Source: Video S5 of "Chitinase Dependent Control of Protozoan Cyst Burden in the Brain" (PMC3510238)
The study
The authors examine macrophages in the brains of mice chronically infected with T. gondii, and use live imaging in culture to test how macrophages interact with the parasite's cysts, whose wall contains chitin.

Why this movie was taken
It is one condition in a set that also includes cysts alone, cysts with added fungal (Trichoderma) chitinase, and cysts with untreated macrophages. Here, cysts of the Me49 strain, purified from infected mouse brains, are cultured with wild-type mouse bone marrow-derived macrophages plus 100 µM allosamidin, a chitinase inhibitor. The paper describes cysts as highly spherical. The frames are a single greyscale view with no fluorescent marker, printed clock or scale bar; they look like transmitted light. Cultures were kept at 37°C and 5% CO2. Images were taken every 10 min, for a stated 14 h; the file has 67 frames, which would be about 11 h at that interval, so the exact span is unsure. Scale is not given.

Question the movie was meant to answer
When chitinase is inhibited, how do macrophages behave around a cyst, and what happens to the cyst over time?

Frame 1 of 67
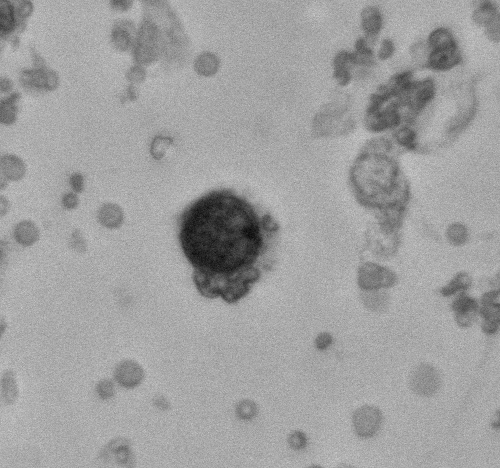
The dark sphere is most likely the Toxoplasma cyst, a modified host-cell vacuole in which slow-growing bradyzoites are packed behind a glycan-rich wall. The study describes that wall as containing chitin. Other work shows that chitinase degrades it and frees bradyzoites, but because Toxoplasma has no chitin synthase, the target may be another N-acetylglucosamine polymer (PMC7056803). The dense, grainy interior and smooth round outline fit a full cyst with its wall holding, since the packed parasites scatter and absorb the transmitted light.

Macrophages crawl, probe surfaces with ruffles and engulf what they can, but a cyst this large relative to its neighbours would be hard to swallow whole. An alternative is to attack the wall from outside with secreted enzymes. Mammals make no chitin but do make family 18 chitinases, which allosamidin blocks (PMC6269690), so this culture asks whether macrophages can still find, hold and damage a cyst when that activity is inhibited.

At the start, lobed material already clings to one side of the cyst, with a smaller piece on an adjacent flank. It could be a macrophage or a clump of the small round bodies scattered around. Cultures of cysts without macrophages contain similar bodies, also clumped, so most are probably blood cells or debris carried through the brain preparation. The cyst shows no breach there. The broader, paler, textured shapes nearby are better candidates for macrophages; movement should tell them apart.

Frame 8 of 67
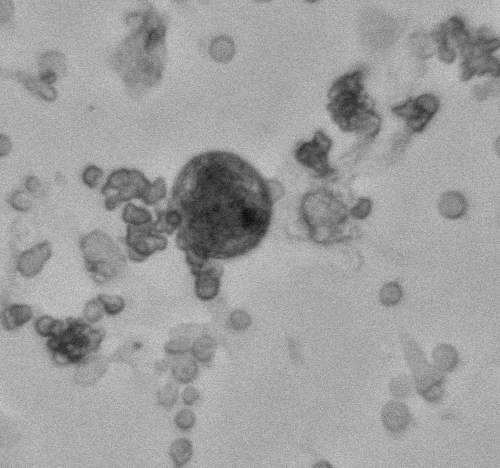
Macrophages are probing the cyst and gathering around it, so allosamidin has not stopped them from reaching it within about 70 min. Thin, spread cells send out long processes. One briefly touches the cyst's flank, and clusters moving in from the opposite side end up pressed against the wall. The small round bodies travel in clumps with these cells, so many are probably debris or blood cells that macrophages are dragging. That makes the lobed material attached at the start, which has since rearranged into a short stalk, less certainly a macrophage.

The cyst has grown about a quarter wider while nearby round bodies kept their size. Most of the gain comes in the first interval, when focus also shifts, so the true swelling may be smaller. Paler zones now separate the dense contents from a thin, continuous rim, probably because water has entered or the bradyzoites have been redistributed. The cyst's outline has become less regular, but no parasites spill out, so the wall appears stretched rather than breached.

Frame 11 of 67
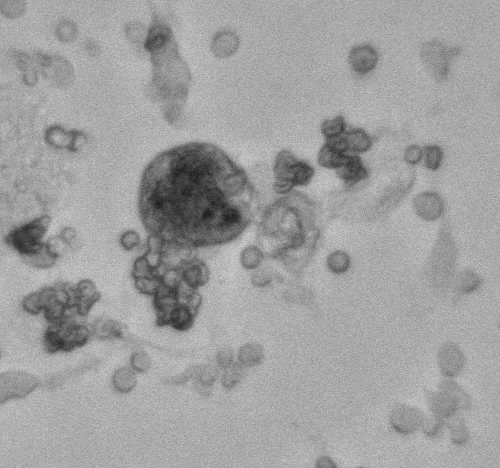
Macrophages now seem to be straining the cyst mechanically, something a chitinase inhibitor would not be expected to prevent. The pale, broad cell beside the cyst closes the gap and meets its flank. On the opposite side, the clusters shift beneath the cyst within one interval, alongside a thin, spread cell, and stay attached. The cyst moves by about a fifth of its width while some nearby bodies hardly move, so it is probably being pulled or pushed by actin-driven traction.

The cyst loses its round shape: the flank facing the pale cell bulges, draws into a dark corner at frame 10, then partly rounds up again. This partial recovery suggests that the wall is still elastic. Paler spaces widen behind that flank, and the rim there is harder to trace, either because the wall is thinning or because a macrophage overlaps it. My earlier "stretched rather than breached" is therefore less secure at this spot, though no parasites are clearly escaping.

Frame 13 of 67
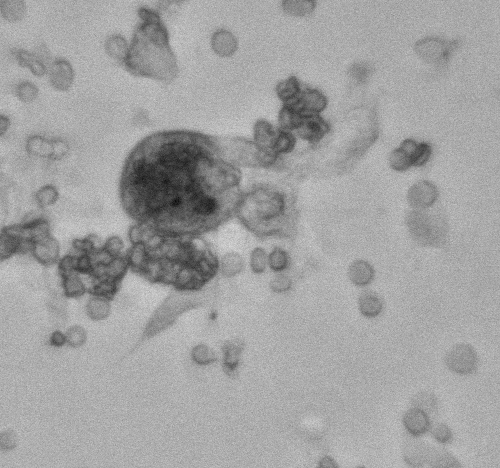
Macrophages are now fastening onto the cyst from several sides. The cyst shifts by roughly a seventh of its width and the pale cell moves with it, while some free bodies stay put, so the two are probably attached and not merely touching. Another band of material now joins the cyst's far shoulder to clusters drawn in beside a thin, spread cell. This could be a macrophage process or cyst wall pulled outward.

Beneath the cyst, the loose cluster compacts within about 20 min into a smooth-edged mass against the wall, and a second cluster closes up to it. The smooth edge suggests that a macrophage has wrapped or engulfed the small bodies, though tight clumping would look similar.

The dense contents remain drawn back from the flank facing the pale cell, leaving a paler, granular zone that tapers toward it. That side is probably weakened or overlapped by a cell; no released parasites are identifiable, so a breach is unproven.

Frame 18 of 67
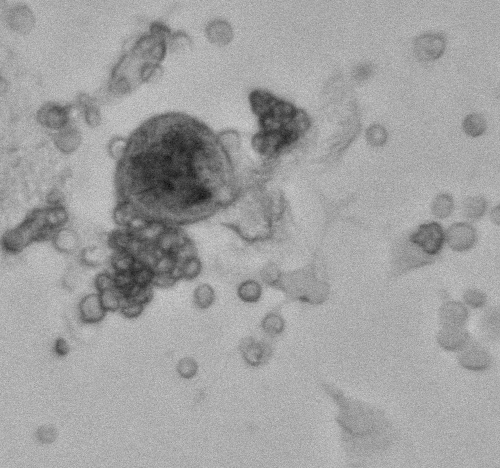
The cyst recovers its round shape as some macrophage contacts loosen, which supports an elastic wall under internal pressure. The band at its shoulder is gone within one interval. A dark lobe fills that corner for about 20 min, then smooths away, leaving a nearly continuous rim and no clear loss of dense contents. The band was therefore more likely a macrophage process than torn wall, and the weakened flank I suspected earlier now looks mostly like deformation or overlap.

Contact is still dynamic. The pale cell separates briefly, touches again, then flattens into a ragged, ruffled sheet beside the cyst. A spindle-shaped cell, probably the one seen beneath the cyst, crawls away, trailing a long process that later retracts. The two lower clusters merge against the wall, but their separate round bodies now show, weakening my engulfment reading.

Thin-walled blisters appear on the shoulder and then the opposite flank. They could be macrophage blebs, attached bodies or local wall lifting; no parasites are visibly escaping.

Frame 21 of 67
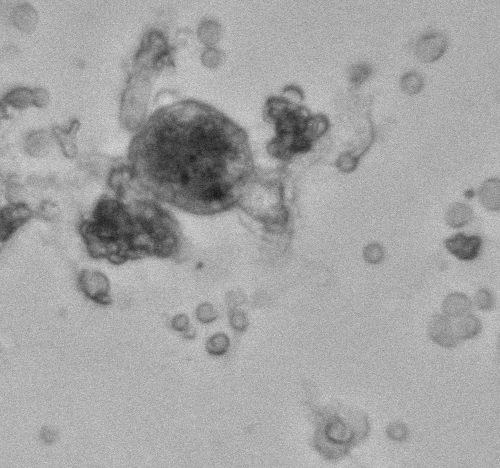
Macrophages keep gripping the cyst and pulling it out of round, and the wall still holds. By frame 20 the flank above the lower cluster flares toward it. One interval later the cyst has shifted away and is rounder but slightly angular, with a narrow strand still reaching toward the cluster. The ruffled cell on the opposite flank changes from a loose sheet into a web with taut edges, as expected if its actin cytoskeleton is under tension. A third cell rounds up, then extends a smooth, blunt process that reaches the cyst.

The lower cluster compacts again and regains a smooth border, so my engulfment reading gains some support. Away from the cyst, a spindle-shaped cell meets a round body that then lies within its outline, probably being engulfed, though overlap is possible.

Thin-walled rings like the earlier blisters still come and go at the edge: the shoulder one fades at frame 19, but a ring sits against the rim at frame 20 and a pale one beside the third cell at frame 21. The rim beneath them stays continuous, which favours attached bodies or macrophage blebs over lasting wall damage. The dense contents and their darkest patch stay inside, and cyst size barely changes.

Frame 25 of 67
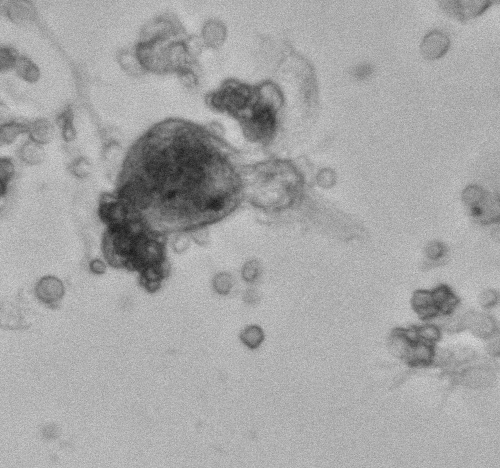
Macrophages grip the cyst from two sides and pull it into a blunt wedge, the strongest distortion since it rounded up. It is nearly round at frame 22, flattens on its upper shoulder by frame 24, and in the last interval draws out toward both the lower cluster and the ruffled cell on the opposite flank. That cell gathers its web into a compact, ring-like body, and a faint, fibrous sheet now stretches away behind it. It probably anchors there and contracts by actomyosin, tensing the wall. Faint parallel lines along the straightened shoulder could be wall folds or an overlying process.

The lower cluster shows separate lobes again, so its smooth border no longer supports engulfment; the bodies may simply be carried and repacked. Recruitment is selective: the third cell withdraws its process by frame 22, while other cells pass by with clumps.

The cyst's two darkest patches stay inside and no parasites visibly escape. The rim blurs where the cluster overlaps it, so a small breach there cannot be excluded.

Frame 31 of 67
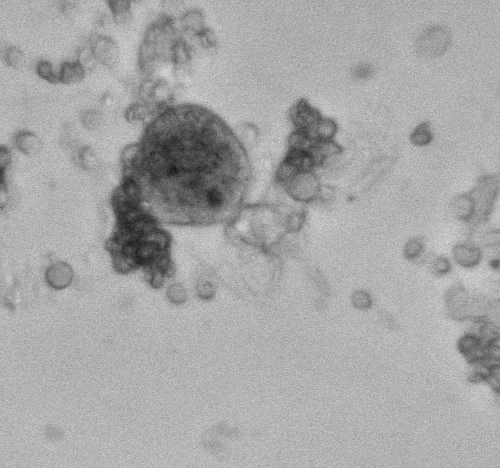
The macrophages shift their hold on the cyst, and the wall springs back again once the pull eases. The ruffled cell first draws the facing flank into a blunt beak, sharpest at frame 27 where a short, taut strand joins them. The flank rounds within one interval, then a longer strand reaches it by frame 30. In the last interval the strand is gone and the cell grips lower down, as a web with taut edges. The cyst is now nearly round apart from a flattened underside between its two attachments, so the deformation is still mostly elastic.

On the opposite side, the cluster spreads up the flank and stays pressed against it, and more round bodies gather at the upper shoulder. A neighbouring clump moves away with its thin sheet, probably carried by a macrophage that never engaged firmly.

The exposed rim is continuous where the beak had been, and the dense contents remain inside. Pulling has therefore left no visible breach there; the flank under the cluster remains hidden.

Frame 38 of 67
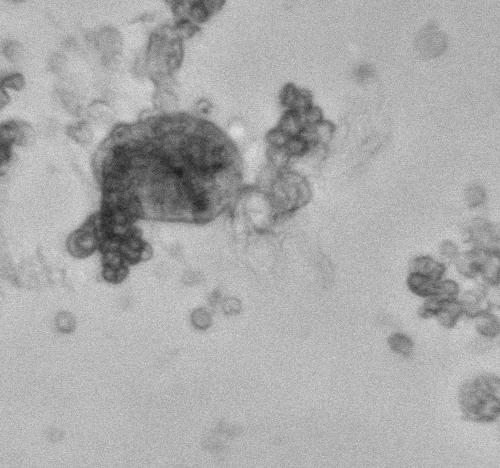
Macrophages are now spreading over the cyst as well as pulling on it. From about frame 33, the cluster climbs the flank as a dense layer and reaches the shoulder by frame 36, picking up a nearby round body on the way. A thin-walled bulge then extends beyond this layer, and the joint outline becomes about a sixth wider than the cyst and its cluster were at frame 31. Probably one or more macrophages are flattening onto the wall, as in attempted engulfment of a target too large to swallow.

The opposite ruffled cell draws the cyst into a blunt corner at frames 33–35, where the contents pale, then gathers into a compact ring as that flank rounds. The underside rounds at frame 32 but is flat again by frames 37–38, so recovery is less complete than my "mostly elastic" reading implied.

A dark streak now joins the two dark patches, perhaps a wall fold or squeezed contents. The exposed rim is continuous, but the wall beneath the dense layer cannot be traced; the bulge could be lifted wall, so a covered breach remains possible.

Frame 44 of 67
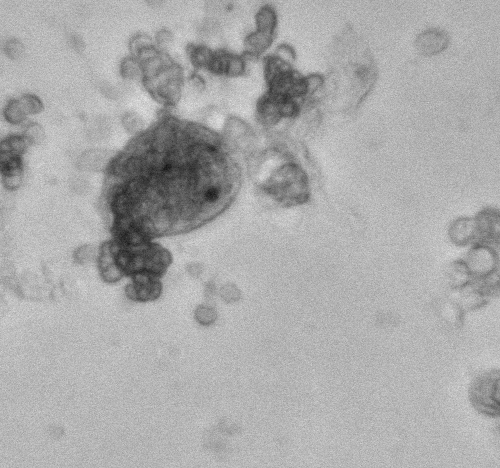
A new macrophage has probably taken hold of the cyst as the ruffled cell on the flank lets go, so the pull comes from another direction. The pale cell above first touches by a small lobe at frame 39. By frames 41–42 a dark knob bridges it to the wall, and by frame 44 the cell hangs on a narrow neck above a blunt peak in the cyst, as expected from actomyosin traction through a small adhesion. The ruffled cell still draws its flank to a point at frame 42, then separates and compacts, and the flank rounds.

The flattened underside has also rounded since frame 41, so the lasting deformation I suggested at frame 38 now looks reversible. The dark streak has broken up, favouring a fold or squeezed contents, and the side bulge recedes by frame 44, consistent with a macrophage retracting or lifted wall settling.

The exposed rim stays continuous around the contents, and no parasites visibly escape; the wall beneath the dense cluster remains hidden.

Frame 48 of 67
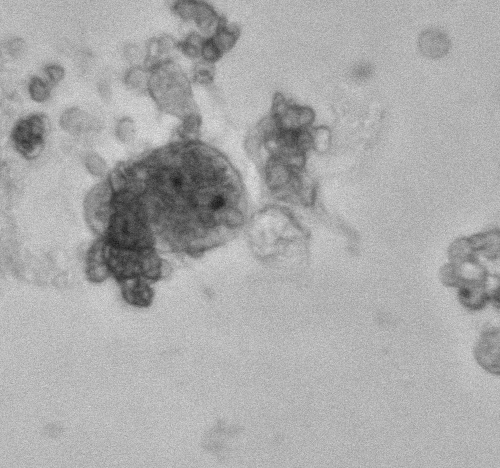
Macrophages renew their hold on the cyst at several points, and the part of its rim that can be seen still contains the parasites. The pale cell keeps its narrow neck throughout, but the peak beneath it rounds within one interval, so its adhesion outlasts the strongest pull. The ruffled cell touches the flank by a short point at frame 46, then shifts lower and loosens into a pale web, while a clump-carrying cell moves into the space it left.

Beneath the cyst, a free round body arrives by frame 46 and is replaced by a small dark cusp. A macrophage process probably drew it in, though drift is possible.

The thin-walled side bulge returns at frame 45, is widest around frames 46–47 and persists, so its earlier recession was temporary. Its pale interior turns granular, which fits a spreading macrophage but could also be lifted wall with contents entering. The two dark patches stay in place. The underside rim is now rougher and harder to follow, so local damage is possible there, but no parasites visibly escape.

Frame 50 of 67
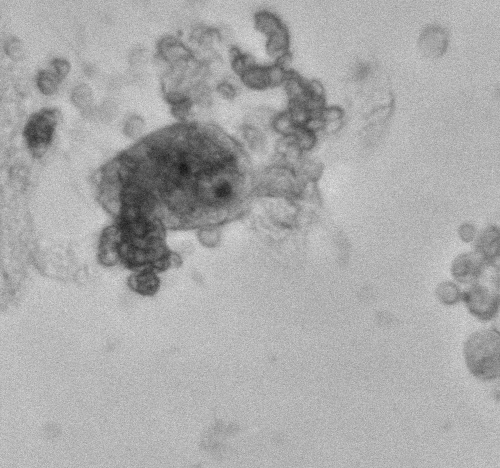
Macrophages tighten their hold on opposite sides of the cyst and stretch it into a flattened, lemon-like shape. The pale cell above first rounds up and separates from its dark knob, which stays on the cyst. Within one interval it spreads into a ragged sheet and meets the knob again, so the knob is probably a sticky contact that can outlast tension. The ruffled cell, probably with the clump-carrying cell beside it, then presses a broad, fan-like lobe onto the flank, and the cyst lies slightly closer to the pale cell.

The side bulge turns more vesicular, then draws into a point whose edge runs straight into the cyst's shoulder. A shared taut envelope fits either a stretched macrophage or lifted wall.

The cusp below flattens, then a round body hangs there, so my "drew it in" reading is doubtful; this could be the same body or a new bleb. The underside rim above it is now smooth and traceable, making damage there less likely. The flank under the broad lobe is blurred, but the dark patches stay inside and no parasites visibly escape.

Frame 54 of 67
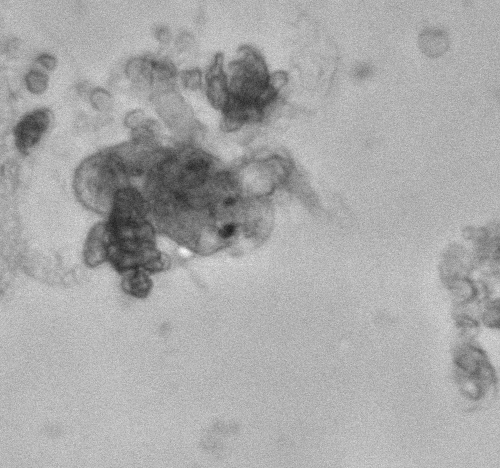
Within one interval the cyst's outline changes abruptly, the strongest disturbance so far, but without the sign that would show rupture. Through frame 53 its rim stays continuous and its overall shape holds. At frame 54 the outline becomes lobed, the contents look paler and rearranged, and a granular lobe extends beyond the darkest patch. That lobe and the rounder, swollen side bulge together make the joint outline about a quarter wider.

Two explanations fit. Macrophages may have spread over or squeezed the cyst, or its wall may have torn locally and slackened. When cysts open under added fungal chitinase, in the companion movie, the parasites scatter into the medium as a cloud of fine grains. Here the granular lobe keeps a bounded edge and no such cloud appears, which argues against an open rupture but cannot exclude a tear covered by a cell.

The ruffled cell rounds up and lets go at frame 51, re-engages, then presses a ring-like body against the cyst, trailing a long process, while the pale cell above joins it by a broad column. The round body below separates from the wall by frame 51, so it was probably a loosely attached body rather than a cyst bleb.

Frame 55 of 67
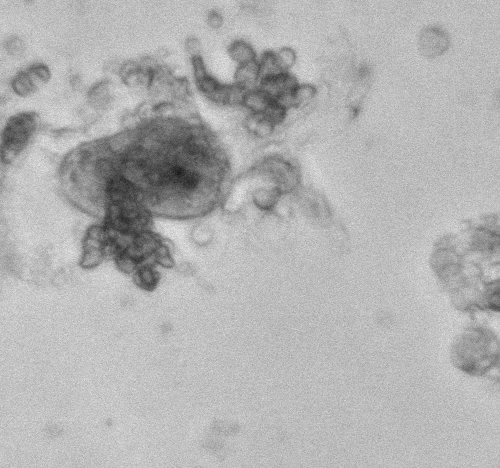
The cyst regains a smooth, taut outline by the next frame, so the lobed form was transient. A torn wall would not be expected to recover its shape so quickly, although a step in background brightness leaves open that this interval was longer than 10 min. The exposed rim is again continuous around the dense contents, and the granular lobe has gone without leaving recognisable parasites outside. That lobe was more likely a macrophage spread over the flank, which then withdrew, although a small hidden tear remains possible.

The ruffled cell has drawn back, and a thin, curved process still joins it to the cyst, while the pale cell's broad column has become a ragged sheet. The cyst lies closer to this sheet, as expected if one grip eased while another pulled. Its two dark patches now appear as one broader patch deeper inside, perhaps because it rolled or its contents shifted.

The side bulge flattens into a tapered envelope continuous with the cyst's outline, still either lifted wall or a stretched macrophage. The pale ring beneath the cyst is probably the round body that came loose at frame 51, since a similar ring sat nearby at frames 52–53; it need not be escaped cyst material.

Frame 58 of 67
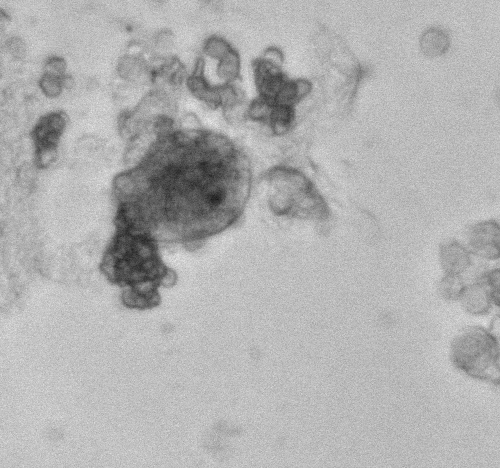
The macrophages keep their grip on the cyst, but the side envelope collapses back toward it and the cyst becomes more compact. Most of the shortening comes in the first interval. By frame 58 only a small lobe remains and the joint outline is about a fifth narrower, while the dense contents look little changed. A spread macrophage pulling in its edge explains this more easily than torn wall, though lifted wall settling back is still possible.

The pale cell above rebuilds a broad column to the cyst by frame 56, holds it at frame 57, then slumps into a ragged sheet, still touching. The cyst shifts toward the compacting ruffled cell, probably under unequal pulls. The lower cluster slides partly off the flank, which now shows granular contents but no obvious breach.

Two dark patches are distinct again at frame 57, so their earlier merging was probably rolling or shifting contents. The pale body below touches the underside, where the cyst forms a brief corner; no parasites visibly escape.

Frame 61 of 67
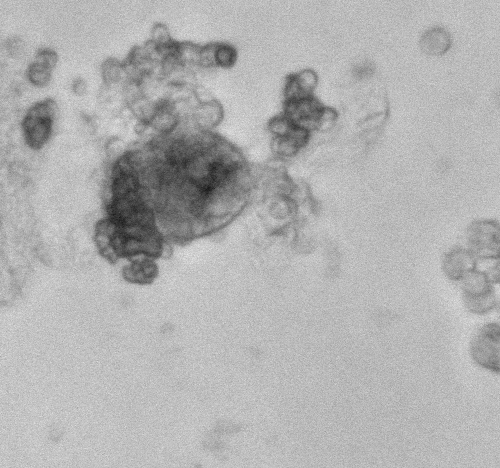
Macrophages now hold the cyst on three sides, and the exposed part of its wall still contains the parasites. The ruffled cell reaches the flank by frame 59, then spreads within one interval into a broad sheet with a large pale compartment, perhaps a vacuole or a gap in its lamella. By frame 61 it has shrunk to a loose web, and the flank tapers toward it, as expected if the cell contracts while attached.

On the opposite side, the lower cluster climbs the flank again and covers it as a dense band. The side envelope can no longer be told apart beneath or beside it, except for a brief blister at frame 60; a macrophage gathering in its membrane explains this more easily than torn wall. Above, a neighbouring clump joins the pale cell, whose thin-walled lobes now obscure the upper rim.

The contents draw back from the lower flank and the dark patches merge into an angular streak, probably through squeezing or rolling. A continuous rim bounds the paler zone. The body on the underside is gone, leaving no visible gap, and no parasites visibly escape.

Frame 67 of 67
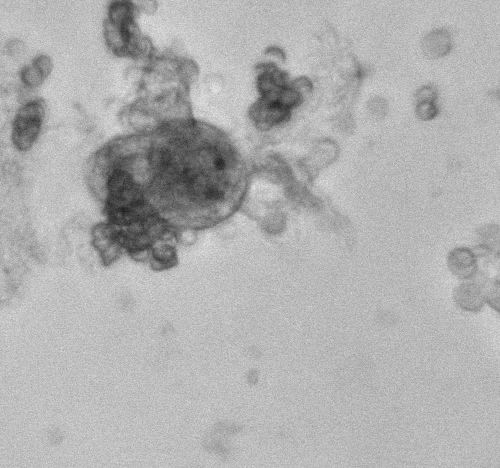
The cyst ends the movie still enclosed, with macrophages attached on three sides. It stays drawn out toward the ruffled cell through frame 64, even while that cell briefly separates at frame 63, then rounds up within one interval. The angular streak resolves into two dark patches again, so squeezing or rolling had merged them, and the wall remains elastic after hours of pulling.

The ruffled cell keeps a pale, ring-like compartment from frames 62 to 65, probably a large vacuole, then stretches into a long spindle still tied to the flank. The pale cell above narrows, then rebuilds a taut column as its neighbouring clump leaves.

The side envelope re-expands around the dense cluster from about frame 63. The cyst's rounded contents now look distinct within it, favouring a spread macrophage, though lifted wall remains possible.

No parasites visibly escape. With allosamidin, macrophages still find and deform this cyst without visibly opening it. That is consistent with chitinase being needed for lysis, but cysts cultured without macrophages also stay whole, so the telling comparison is with cysts facing untreated macrophages.

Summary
A Toxoplasma cyst shelters bradyzoites behind a glycan-rich, chitinase-sensitive wall; macrophages can attack it by adhesion, traction and secreted enzymes, including the chitinases allosamidin blocks. Times assume 10-min intervals. At the start, the cyst is dense and round, with material already attached. By 70 min (frame 8) spread cells have probed it and clusters press against the wall, while it appears wider and somewhat paler. From about 1.5 to 5 h, cells attach on several sides and repeatedly draw it into corners or beaks, probably by actomyosin traction. It rounds up when grips loosen, as at 2 h 50 min (frame 18). By about 6 h (frame 38) a dense cluster has climbed one flank beside a thin-walled bulge. Around 8 h 50 min (frame 54) the outline becomes lobed, but it is smooth again in the next frame, with no cloud of parasites. At 11 h (frame 67) the cyst remains enclosed, with macrophages on three sides.

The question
The movie answers this partly. With allosamidin present, macrophages still reach, hold, spread against and deform the cyst (frames 8, 18, 25, 38 and 67), so recognition and adhesion persist. No escaping parasites are recognisable, and a continuous exposed rim persists at frame 67. The companion movies support a role for chitinase: cysts alone stay whole and round; added Trichoderma chitinase scatters parasites as fine grains after about 1 h; a cyst with untreated macrophages loses its outline inside a cell mass by about 7 h, while one with AMCase-null macrophages is still recognisable at the end. Each shows only one or two cysts, this movie has no readout of enzyme activity, the flank beneath the dense cluster is hidden, and parasite viability is unknown. Allosamidin may also bind the chitinase-like protein Ym1 (PMC6269690), so its effect need not be only enzymatic.

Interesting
1. The cyst appears about 40% wider by frame 18 than at frame 1, though only about 18% wider than at frame 2, since focus shifts at the start. The cyst cultured alone keeps its width to within a few per cent, so swelling or flattening here may depend on macrophages or the drug. Its contents pale even more, however, so paling alone is not a sign of macrophage damage. Confidence is low to moderate. Z-stacks of cysts alone, with or without allosamidin, plus a viability dye, would test it.

2. The wall recovers after hours of pulling, suggesting an elastic shell under internal pressure. I am fairly confident of the recovery, less so of its cause. Chitinase-sensitive glycan need not be the only source of strength: cysts lacking the mucin-like wall protein CST1 break easily under mechanical stress (PMC3873430). Traction inhibitors such as blebbistatin, and micropipette aspiration of cysts with or without chitinase, could separate cell force from wall softening.

3. A thin-walled side envelope expands and recedes beside the dense cluster (frames 38, 54 and 67). Similar bulges form on the untreated cyst with macrophages but not on the cyst alone, so it is probably a macrophage attempting to engulf an oversized target; macrophages are known to squeeze soft targets during phagocytosis (PMC8585483). Lifted wall remains possible, and confidence is moderate. Membrane-labelled macrophages with a lectin-labelled cyst wall, imaged in three dimensions, would distinguish them.

